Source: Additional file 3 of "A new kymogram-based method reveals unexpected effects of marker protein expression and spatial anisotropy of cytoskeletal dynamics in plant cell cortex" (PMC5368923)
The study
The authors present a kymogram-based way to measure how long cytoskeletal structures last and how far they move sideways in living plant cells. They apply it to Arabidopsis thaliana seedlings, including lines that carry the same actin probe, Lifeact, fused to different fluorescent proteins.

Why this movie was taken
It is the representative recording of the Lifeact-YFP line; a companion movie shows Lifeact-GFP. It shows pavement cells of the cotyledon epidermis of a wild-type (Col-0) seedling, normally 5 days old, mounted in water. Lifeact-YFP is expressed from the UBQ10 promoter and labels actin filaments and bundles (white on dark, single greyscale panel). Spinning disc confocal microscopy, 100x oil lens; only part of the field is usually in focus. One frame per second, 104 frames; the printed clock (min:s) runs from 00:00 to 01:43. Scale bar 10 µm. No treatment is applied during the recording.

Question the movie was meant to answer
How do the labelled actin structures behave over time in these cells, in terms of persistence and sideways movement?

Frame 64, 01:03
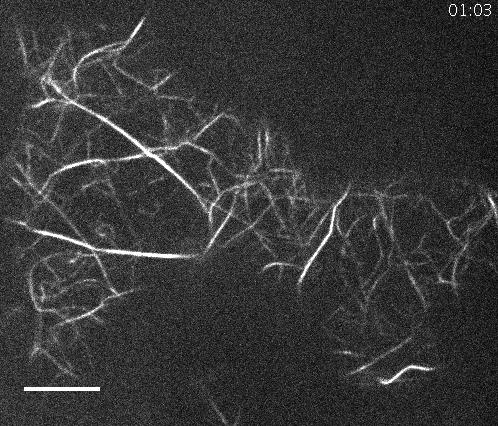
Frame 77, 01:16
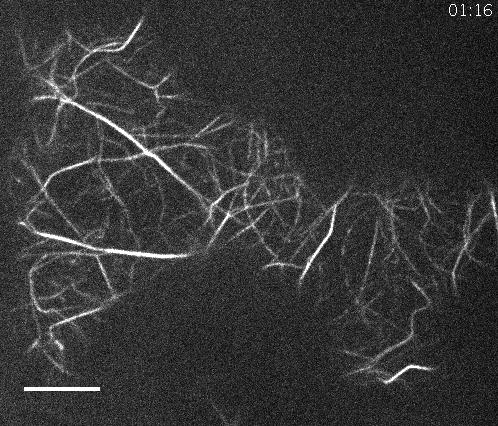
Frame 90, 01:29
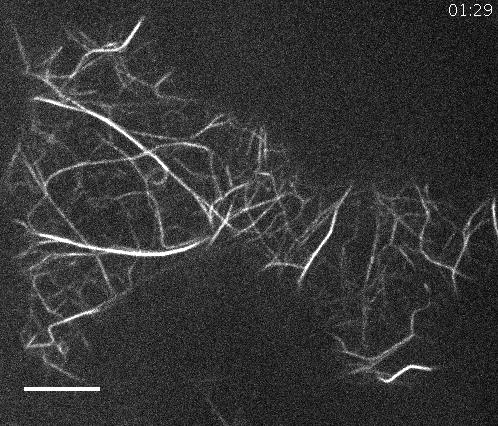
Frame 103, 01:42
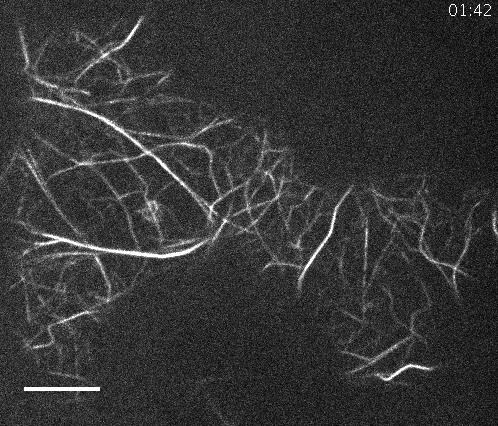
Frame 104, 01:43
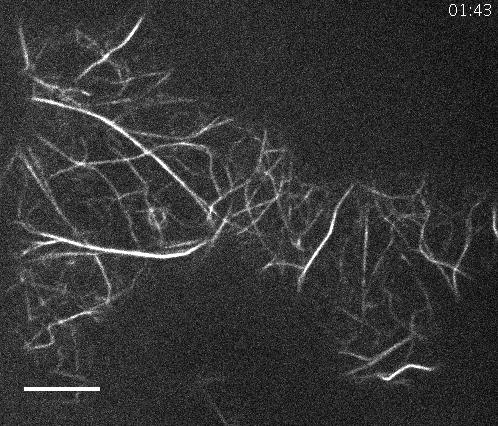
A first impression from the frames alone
An actin ring leaves a bundle, travels about 5 µm along a thin link and brightens near a filament crossing. The frames show a ring about 2 µm across against the upper bundle from about 01:25. It dims to a disc by 01:34–01:36 and is bright again at 01:37, at about the level where a side filament meets the link at a steep angle. It then continues toward the lower bundle as a knotted coil and reopens as a ring at 01:43. The link stays visibly continuous. From earlier work, myosin XI carries organelles along actin at such speeds or faster. I infer either an organelle that collects actin as it meets the crossing, or a filament loop dragged along. Brightening near a crossing is not explained by simple carriage and would suggest that the cargo sweeps up or nucleates filaments; refocusing is the plain alternative.

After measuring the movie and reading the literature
A travelling actin ring that changes brightness
In one leaf skin cell, an actin ring about 2 µm wide slipped from beside a thick cable, moved about 6 µm along a thin strand and nearly doubled in signal, but a second ring in the same cell changed just as much without meeting another filament, so the crossing need not be the cause.

The tests that would settle what this ring is, a z-stack, an organelle marker, a myosin mutant and more events, cannot be run on this file. The one comparison that could be run went against the most interesting reading.

What is seen, once, in one cell: late in the Lifeact-YFP recording a faint actin ring about 2 µm wide sits beside a thick cable, then moves about 6 µm in 9 s along a thin strand between two cables. It looks like a ring, a disc, a sharp ring, a two-lobed cage and a ring again. A kymograph shows one descending streak. Haze lingers at the starting place for a few frames, so that it is one object throughout is likely but not proven.

Its signal rises: 1.76-fold on average after frame 98, or 1.77-1.92-fold with other disc sizes, and none of 300 control discs rose as much. But the maximum comes at frame 101, about 1.7 µm past the filament crossing. Neighbouring filaments also brighten by 10-30%, and the late cage overlaps the strand.

A second ring in the same cell, frames 55-70, is the natural comparison because it meets no crossing. Handled identically, it appears within two frames and then halves, a 2.05-fold difference. Of two rings, therefore, two change about twofold and only one was near a crossing. The crossing is not needed to explain the change. An earlier version of this report called the second ring steady; that was wrong.

I favour an unevenly actin-coated, roughly spherical body carried along the strand while its depth or orientation changes. Both rings alternate with discs, as slices through a hollow ball would. Neither keeps a constant total, so an even, fully sampled coat is ruled out; whether the coat is patchy, partly out of the section, or truly growing and shrinking remains open. A dragged loop of strand is the main structural rival, since the companion movie shows a lasso on a cable. That companion showed no isolated travelling ring (0 of 1). Cargo, motor and actin assembly are untested.

The source paper does not mention rings, and its figure from this recording stops at 30 s, before the event. The nearest opened paper found, in fixed pavement cells, ARP2/3-bearing organelles of this size touching actin bundles, nine of 112 almost wholly overlapping actin. What remains new is a single live sequence of such a ring on the move; its cause is unknown.

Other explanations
A. Cargo gathers or nucleates actin as it moves (about 15%); specifically at the crossing, about 5%. For: total rises 1.76-1.92-fold and shape thickens, n = 1. Against: peak is 1.7 µm beyond the crossing; ring 2 varies equally with no crossing.
B. Filament loop or buckle of the strand dragged along (about 15-20%). For: companion movie shows a lasso on a bundle at frames 76-84; late frames look coiled and overlap the strand. Against: ring 2 is closed and detached at frames 56-59; filled-disc phases are not expected of one flat loop.
C. Two unrelated rings (about 5%). For: haze remains at the old site at 97-99. Against: intermediate discs at 96-97 and a continuous streak.
D. Noise, repeated frames or whole-field refocus as the only cause: excluded. Local depth change is not excluded.

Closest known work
Nearest: PMC3709099 (opened). Fixed Arabidopsis pavement cells; ARP2/3-positive organelles 0.4-3.7 µm, those >1 µm rare; 100 of 112 touched actin bundles, 9 of 112 had near-complete actin overlap. Same: cell type, size, bundle contact, occasional actin overlap. Differs: fixed, no movement; most ARP2/3 judged latent. Left as new: one live sequence of an actin ring travelling and changing.
PMC4911103 (opened): cp-actin filaments on the chloroplast periphery; same: actin on an organelle; differs: light-driven chloroplast movement.
PMC3953408 (opened): circular F-actin bundles as tracks for mitochondria in root hairs; differs: a track, not a travelling ring.
PMC5815851 (opened): stromules anchored on actin; PMC2504477 (opened): streaming along F-actin; PMC7061858 (opened): same lab's Lifeact-GFP cotyledons. No travelling actin rings in the passages read of these three.
Searches match titles and abstracts only, so a ring shown inside a paper could be missed.

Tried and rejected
First draft claimed that ring 2 stayed steady through its ring and disc phases, so that ring 1's rise exceeded a depth effect. With the same baseline subtraction as ring 1 this is false: ring 2 differs about 2-fold, and the claim is withdrawn. Its appearance is also steeper than first stated (1.3k to 11.7k, f54-56). Automatic ring tracking was unreliable near bundles; the ring filter found mainly mesh corners in both movies, with only ring 2 clear at f56-59. The first ring-filter script gave no output. Fixed-window total rises about 70k to 90k but neighbouring-window signal rises about 10-15% too, so it is only supporting.

